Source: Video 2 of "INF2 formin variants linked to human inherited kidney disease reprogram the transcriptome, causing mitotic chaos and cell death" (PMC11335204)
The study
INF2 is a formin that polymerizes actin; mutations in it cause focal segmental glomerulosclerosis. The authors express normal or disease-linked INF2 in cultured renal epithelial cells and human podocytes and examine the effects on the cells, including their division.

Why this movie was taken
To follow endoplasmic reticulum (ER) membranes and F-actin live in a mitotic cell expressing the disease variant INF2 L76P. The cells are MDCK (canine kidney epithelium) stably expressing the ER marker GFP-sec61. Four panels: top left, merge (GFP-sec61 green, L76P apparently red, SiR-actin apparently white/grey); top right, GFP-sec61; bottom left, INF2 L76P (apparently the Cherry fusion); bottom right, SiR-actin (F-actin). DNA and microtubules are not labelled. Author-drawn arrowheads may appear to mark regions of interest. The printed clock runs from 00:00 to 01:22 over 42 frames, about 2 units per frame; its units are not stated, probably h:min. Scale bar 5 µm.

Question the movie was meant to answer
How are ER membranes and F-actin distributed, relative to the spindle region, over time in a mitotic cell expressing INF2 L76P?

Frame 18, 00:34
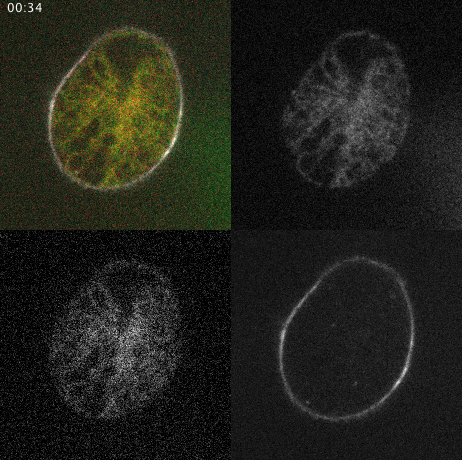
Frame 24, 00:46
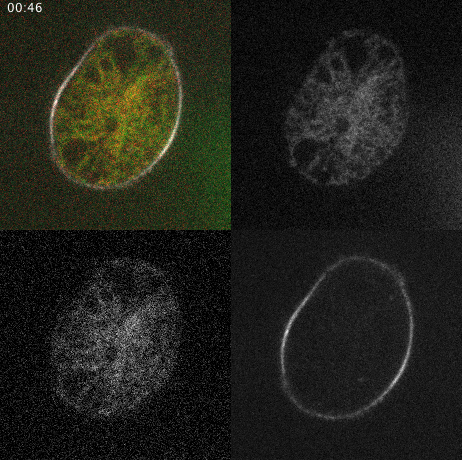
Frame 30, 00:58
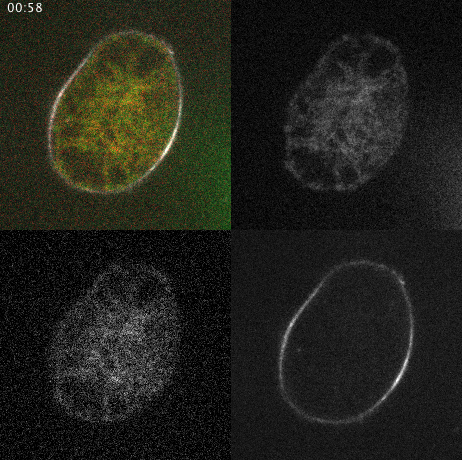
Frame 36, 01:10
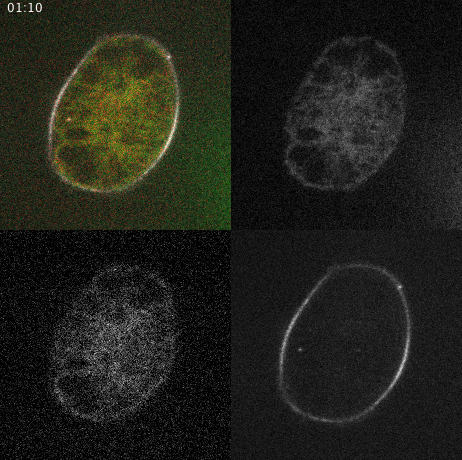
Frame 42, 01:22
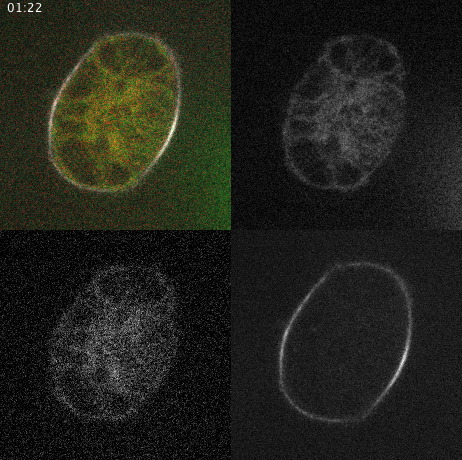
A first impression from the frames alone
ER topology inverts: ER takes the cell centre and membrane-poor space is pushed to an ER-lined periphery. Frames: large off-centre ER-poor pockets early on are replaced by a dense central ER core. Smaller pockets then lie at both ends and along one flank, each bounded outside by a thin ER rim. The layout lasts to 01:22. Established: the usual mitotic arrangement is ER around a largely ER-free spindle. Inference: this goes beyond strands invading a spindle. It could be a collapsed or monastral array with chromosomes displaced outward in a rosette, individually wrapped by ER. The late, rounded pockets could also be vacuoles or other organelles.

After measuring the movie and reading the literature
ER fills cell centre, empty pockets move outward
In one dividing kidney cell carrying a disease form of INF2, internal ER membrane gradually fills the middle of the cell and the membrane-poor spaces end up as separate pockets just under the surface; whether those pockets hold chromosomes was not imaged in this cell.

What cannot be shown comes first. This movie has no DNA, tubulin or z-stack, so the content of the pockets and the cause of the change are untested in this cell. The nearest test available, a DNA-labelled cell in Video 1, only partly supports the first reader's idea of chromosomes displaced outward and individually wrapped.

A normal mitotic spindle sits in a space largely free of ER. Here, in one of one rounded MDCK cell expressing INF2 L76P, that space closes from the inside. ER-poor area in the inner half falls from 28% (frames 1-6) to about 3-4% after frame 30, while in the outer half it rises from 20% to 40%; the L76P channel agrees. A thin outer ER rim reaches about twice the pocket floor from frame 31, after an early dip. The change is smooth and the actin ring stays sharp, but the outline loses about 15% of its area, so a slow tilt is possible. 'Inversion' overstates it: the deepest part was ER-rich at the start and central ER eases slightly at the end.

In Video 1 a lasting central ER mass is seen in one of two L76P cells. There ER at the centre rises from 0.13 to 1.43 of the cell mean. DNA leaves the centre and 54-85% of it sits in ER-poor pockets, against 12-21% for rotated DNA. Two results go against the stronger reading: only 42 of 100 pocket observations contain DNA (20 by chance), and DNA is not enriched in the outer half beyond its share of area. The other cell has central ER only briefly, then divides. In one wild-type control cell INF2 signal stays out of the spindle space (Fig 7A).

The best account is therefore the late stage of the reported ER invasion, with chromosomes in some pockets and other contents, or none, in the rest. Collapse of a multipolar spindle is a guess: the MTOC counts are from R218Q, and the finding that ER protein RTN4 stays at centrosomes on monopolar spindles comes from HeLa cells without INF2.

The paper already reports ER invading the spindle space and enveloping scattered chromosomes, and Fig 4G shows the central-ER layout. The nearest outside paper, PMC9066052, has chromosomes wrapped in ER beyond an intact spindle zone. What remains is a measured radial exchange in one cell: a detail of a known finding, not a new phenomenon. Tubulin and DNA in z-stacks, followed to mitotic exit, would test it.

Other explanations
1. Tilting or slipping optical plane over an ordinary ER-free spindle (about 0.15). For: single plane, 15% smaller outline, shape change. Against: smooth frame correlation, sharp ring; Video 1 cell shows central ER with chromosomes still in plane. Not excluded.

2. Late rounded pockets are largely vacuoles or other organelles (about 0.15; raised after). For: smooth outlines; 58 of 100 Video 1 pocket observations lack DNA; DIC of dying R218Q cells shows vesicle-like bodies. Against: pockets keep the angles of the early clefts (kymograph); larger ER-poor areas in Video 1 hold most DNA. A mix is likely: chromosomes in some pockets, organelles or empty spindle space in others.

3. Monastral spindle with chromosome rosette (about 0.1, a special case of the main explanation). For: one ER focus with radial strands in frames 8-10; about 10% of R218Q mitoses have one MTOC. Against: most have 3-4; late core broad; pockets at two ends and one flank. No tubulin test.

4. Early nuclear envelope reassembly or slippage (about 0.05). For: rims strengthen late. Against: cell stays round; rims weaker than the closed rings in Videos 1 and 3.

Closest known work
PMC11335204 (source; opened in passages): same process, called invasion. Left as new: only the measured radial exchange of ER-poor space in one cell.
PMC9066052 (opened), nearest outside paper: misaligned chromosomes beyond the membrane-free zone are wrapped in ER and lead to micronuclei. Same: chromosomes among ER. Differs: there the ER-free spindle zone persists; here ER fills the centre.
PMC13337110 (opened): RTN4 gathers at mitotic centrosomes by dynein and stays there on STLC monopolar spindles. A possible mechanism only; no INF2.
PMC6713755 (opened): ER gathers at spindle poles along astral microtubules in fly spermatocytes.
Abstract only: PMC11431639 (INF2 variants alter ER shape); PMC10690056 (Rab1 loss builds up polar ER).

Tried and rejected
- First segmentation by actin threshold failed; replaced.
- Splice, focal jump and bleaching as sole causes: not supported.
- Start at frame 18: rejected; under way by frames 7-12.
- My earlier statement that most Video 1 pockets contain DNA: withdrawn (42 of 100).
- My earlier statement that chromosomes shift toward the cortex: narrowed to 'leave the centre'.
- Video 4 chromosome ring: 1 R218Q cell, low-resolution, no ER; DNA-poor centre only at 03:00-04:00 and reversed by 05:00, so it speaks against a lasting layout and is no longer used as support.
- Video 1 frame 26 dropped (arrowhead). Its upper cell is cut by the image edge and the split from its neighbour is approximate.

